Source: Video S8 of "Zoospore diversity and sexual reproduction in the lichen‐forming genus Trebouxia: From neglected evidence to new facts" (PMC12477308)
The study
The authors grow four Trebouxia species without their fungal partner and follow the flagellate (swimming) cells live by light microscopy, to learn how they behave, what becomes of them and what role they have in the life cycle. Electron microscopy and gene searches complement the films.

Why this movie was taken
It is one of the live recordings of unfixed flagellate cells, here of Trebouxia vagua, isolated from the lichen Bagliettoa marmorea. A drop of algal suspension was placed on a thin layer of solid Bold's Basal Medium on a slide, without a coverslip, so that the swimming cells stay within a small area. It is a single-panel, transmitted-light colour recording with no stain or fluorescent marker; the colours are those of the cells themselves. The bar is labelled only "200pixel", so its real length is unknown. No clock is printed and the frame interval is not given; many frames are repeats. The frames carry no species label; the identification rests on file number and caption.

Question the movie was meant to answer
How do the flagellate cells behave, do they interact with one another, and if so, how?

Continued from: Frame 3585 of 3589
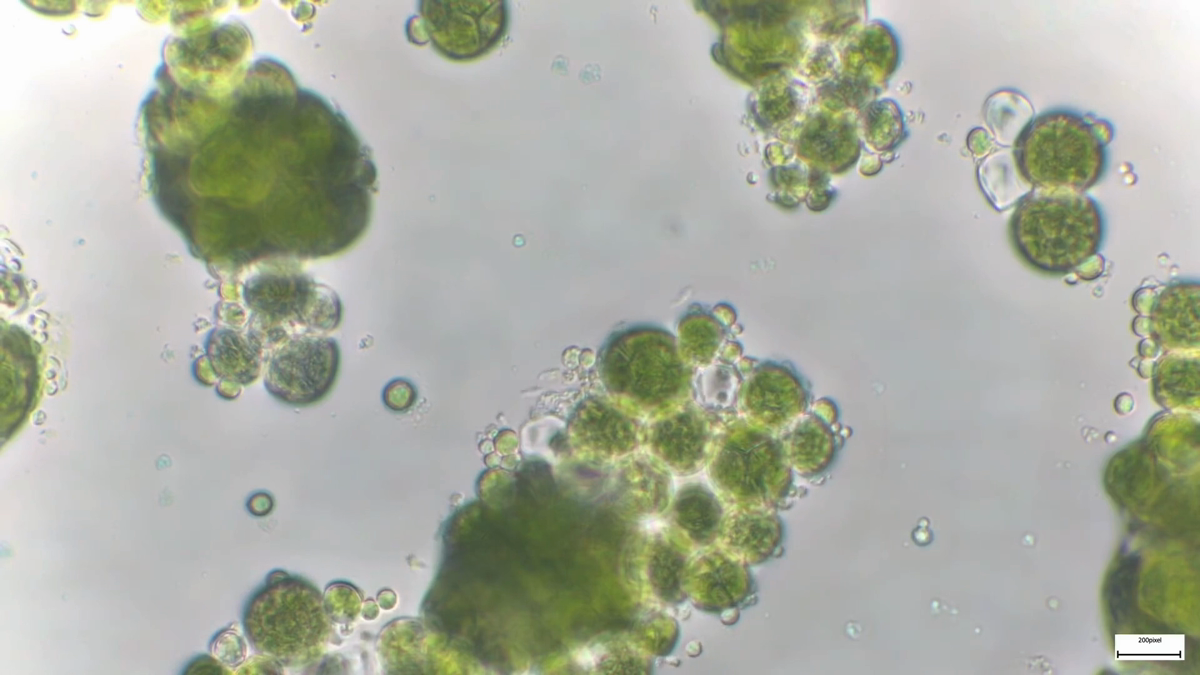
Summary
*Trebouxia vagua* lives here mainly as clumps of large walled cells filled by lobed chloroplasts, with smaller walled cells, clear emptied-looking envelopes and a few cells with internal partitions, probably sporangia. No release is seen, so the swimmers came from earlier or from out of view. The film has no clock, so times are frame numbers.

Pale, slender, tapering flagellates circulate along the walled cells throughout. Early on, two of them join at one end beside a small walled cell on the central clump (121–157) and are replaced by one broad body (169). It stays, shortens (by 445) and becomes round (by about 3300), still in place at the end: a probable fusion followed by settling. At a walled cell partly out of view, one swimmer parks for much of the film (from about 475) and another settles (2245–2365), then shortens and rounds. Most other encounters end in parting: off the outer flank (1345–1369), below the clump (2113–2221) and at the upper flank (2521–2533). Swimming continues to the end.

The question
Behaviour is clear: most flagellates stay active and loosely held around certain walled cells, crossing open liquid only now and then (769–793); some stop against walled cells and a few round up. Attraction, surface-following and a deeper rim of liquid remain unseparated.

They do interact. Close approaches and brief contacts are common, and one pair very probably fuses (121–169). The joined pair resembles the bent figure made by *T. angustilobata* gametes joined at their rear ends in the same study, and no partner is seen leaving. Membranes, nuclei and flagella are not resolved, so plasmogamy is the best reading rather than proof, and one event cannot give its frequency. Swimmers that settle alone could be zoospores or unmated gametes. Work on *T. lynnae* also interprets flagellates as gametes, because vegetative cells hold twice their DNA (PMC12835649).

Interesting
1. Swimmers favour some walled cells strongly. Movement is frequent around the partly hidden cell, the central clump and the lower-left clump, but almost absent around the other clumps and beyond a few cell lengths from a wall. In the authors' release film of this species, swimmers appear around a neighbouring clump after release, so closeness to the release site need not be the whole reason. High confidence in the pattern, low in the cause. Test: track swimmers around living, killed and inert particles of equal size, and with culture filtrate.

2. Joining and settling both happen against small walled cells. A wall may simply slow swimmers enough for gametes to hold on, or give an anchor for rounding. Low confidence, from one joining. Test: count contacts, joinings and roundings at walls and in open liquid, with DNA staining of the rounded cells.

3. A clear pocket has a fixed shaded area crossed by one or two small moving bodies (727–775, 829–889, 2533–2545). They sometimes vanish (1321), so it may be an open gap rather than a trap. Swimmers, residue or a contaminant are possible. Low to moderate confidence. Test: focal stacks, wall staining, chlorophyll fluorescence.

